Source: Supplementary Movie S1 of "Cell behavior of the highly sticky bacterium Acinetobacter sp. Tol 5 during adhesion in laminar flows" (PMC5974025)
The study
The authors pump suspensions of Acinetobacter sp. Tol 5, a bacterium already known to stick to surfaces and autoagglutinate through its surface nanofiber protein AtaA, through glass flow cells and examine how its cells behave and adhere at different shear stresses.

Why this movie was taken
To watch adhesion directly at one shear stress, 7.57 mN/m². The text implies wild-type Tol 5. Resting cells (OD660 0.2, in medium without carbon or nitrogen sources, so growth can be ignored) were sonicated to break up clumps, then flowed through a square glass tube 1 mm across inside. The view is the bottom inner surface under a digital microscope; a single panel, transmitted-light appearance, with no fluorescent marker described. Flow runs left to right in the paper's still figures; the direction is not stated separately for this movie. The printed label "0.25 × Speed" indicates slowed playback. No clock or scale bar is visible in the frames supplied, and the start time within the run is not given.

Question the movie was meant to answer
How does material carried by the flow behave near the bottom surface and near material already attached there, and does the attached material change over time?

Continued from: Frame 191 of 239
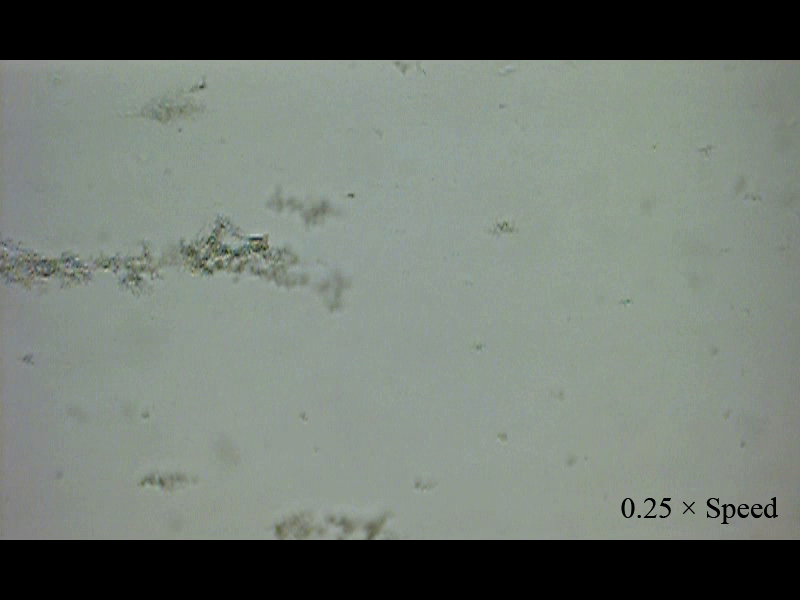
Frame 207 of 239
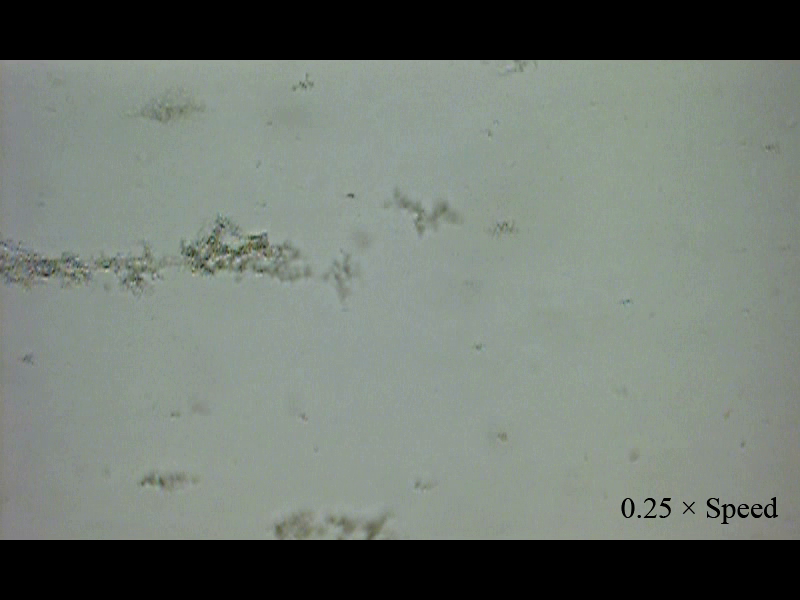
The second clump of Tol 5 cells now looks captured, so final release has become less likely. It has crept only slightly downstream while the third clump, drifting freely, covers more than ten times that distance. Instead of leaving, the clump and the held tail upstream of it both shift a little toward the chain's axis, as drag would align a tethered string. The link between them is barely visible; AtaA-bound cells probably bridge the gap, though tangled strands could contribute. The clump also comes into sharper focus, suggesting that it is settling or swinging toward the floor, where AtaA could gain further anchorage on glass. Contact with the glass is not shown.

The third clump unfolds into a zigzag, probably by turning, and its trailing end crosses an attached speck without being braked or dislodging it. A haze in the gap behind the head disappears, so it was probably a passing body rather than a gain. The older chain gives a little more: the head's tip resumes its sideways shift and the head's base edges downstream, probably because the added string pulls on it.

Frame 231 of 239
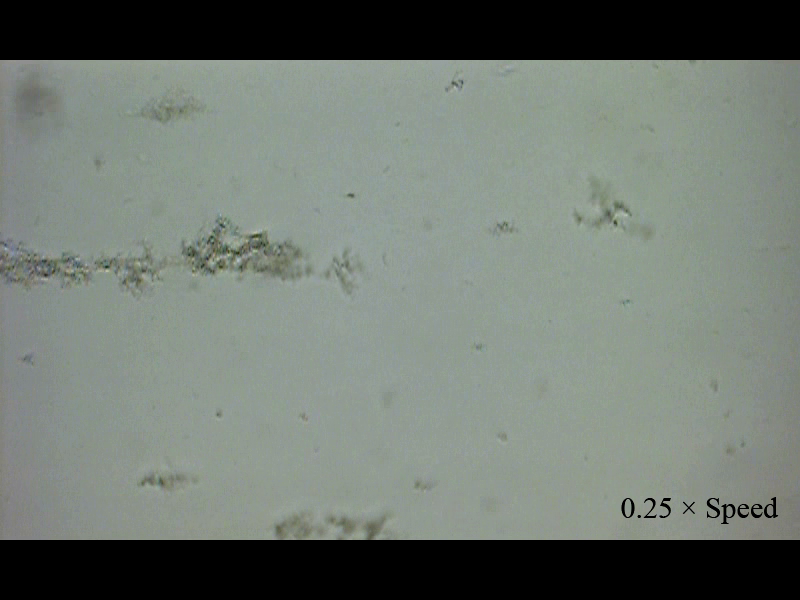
The second clump of Tol 5 cells remains captured, and the lengthened assembly seems to be settling under steady drag. It has moved barely downstream while its lower limb tilts that way, and it looks sharper, consistent with further turning or settling toward the glass. The link to the held tail is no clearer than before, so AtaA bridging is still an inference.

The third clump passes right across a small attached clump without being braked, and the attached clump keeps its place and shape. Parts of the passing clump come into focus while others blur, so it is probably tumbling across depths; during the crossing, too few AtaA bonds formed to hold it, or the surfaces never met. A blurrier body overtakes it from behind and emerges at its front, with no sign yet that the two drifters aggregate.

The head's tail looks fuller, but a fast haze crossed the head's upstream part just beforehand, so this is probably overlap rather than a gain.

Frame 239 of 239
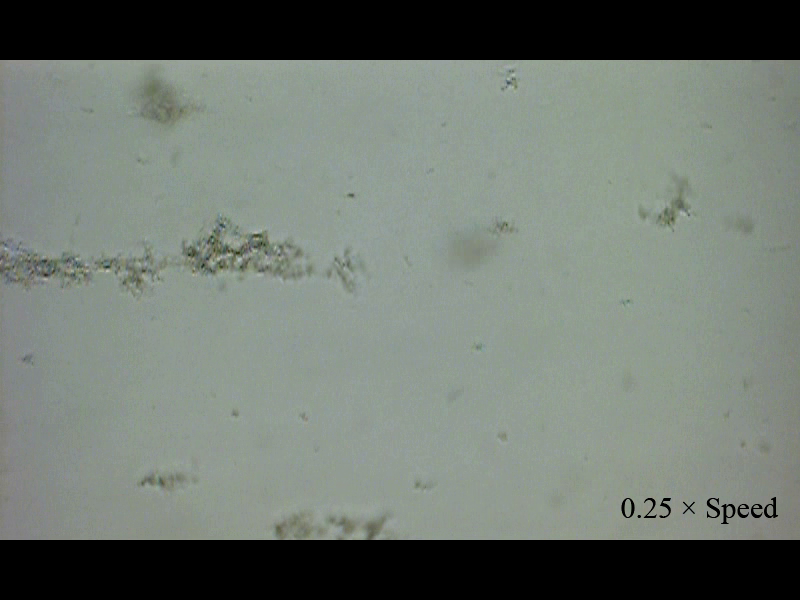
Tol 5's chain ends the movie with its two captured clumps still attached, and the head's tail has gained nothing more. It thins again as the haze that made it look fuller sweeps downstream, about six times as fast as sharp near-floor drifters, so that body was probably well above the attached cells and out of AtaA's reach. The second clump stays put while drifters move on, supporting a hold that lasts at least over this short sequence. The small piece caught earlier is overlapped by the first clump and can no longer be followed separately.

The third clump and the body that overtook it separate, with no lasting aggregation. The clump's outline folds again, probably by tumbling. One small speck creeps at about a third of near-floor drifter pace, consistent with wall drag or weak, transient contacts. A blurred clump now overlaps an attached one upstream, its outcome unseen.

Across the movie, most encounters fail, but three close contacts at the downstream end add material to the chain without visible growth or shedding, and the chain bends and stretches under the load. AtaA is the likely bond, although this movie does not test it.

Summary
Acinetobacter sp. Tol 5 cells, which need AtaA both to bind glass and to clump (PMC3498257), form an open chain of clumps along the flow that stays attached to the glass. The label gives quarter-speed playback but no clock, so times are frame numbers. Most passing cells and clumps cross or skirt the attached material. Three close contacts at the chain's downstream head end differently. A small piece slides under the head, stops at one end and swings downstream (about frames 99–115). A large clump slides along the chain from about 116, loses half its pace by 151 and is hinged near the tip by 159–167. A second clump meets the tail so formed, stops just beyond it by 191 and is still there at 239.

The older chain yields as it gains. Its last cluster and head creep downstream from about frames 60–90, before any capture. The head's dense tip then moves sideways as the large clump is braked (143–167), pauses, and moves again once the second clump hangs on (191–239). AtaA probably forms the bonds, though the movie does not test it.

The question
Most carried material passes without stopping: blurred clumps travel faster, probably higher up, and sharp drifters travel slowly near the floor. Overlap with attached material usually ends without retention (61–91, 121–139 and 207–239). Attached material can capture more, and all three captures happen at the head or the tail behind it. This fits the authors' title for the movie, stacking of flowing cells at the rear of immobilized clumps. The attached material does change: it lengthens downstream while the head rearranges and its upstream neighbours stretch slightly. I found no new attachment to bare glass and no shedding when comparing early with late frames. Heights, the bonds themselves and longer-term stability remain unresolved, as does dependence on shear, because only one shear stress is shown.

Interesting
Captured clumps may seed further capture. The second clump stops beside the tail made by the first, and the first slows where the small piece was already held. The link behind the tail is faint and overlap hides the other contact, so I am moderately confident of the first case and less so of the second. Tracking many arrivals at tails and at bare glass, with an ataA-deletion strain for comparison, would test this.

The chain behaves like a soft, yielding strand. The tip shifts by about two-fifths of its own width in all, while separate attached clumps and specks stay fixed, which excludes stage drift. I am confident of both the tip's shift and the slower creep. In another bacterium, drifting flocs that stick to a pillar are drawn out by flow in under a second and then keep deforming viscously (PMC4538384); AtaA-bound clumps may do something similar. Stepping the shear up and down while tracking fluorescent cells would separate elastic bending from bond rearrangement.

Some specks creep at about a third of the usual near-floor pace (127–151, 239). They may be making brief AtaA contacts, or simply lie very close to the wall. My confidence is low. Height-resolved tracking of wild-type, ataA-deletion and inert particles of matched size would distinguish these.

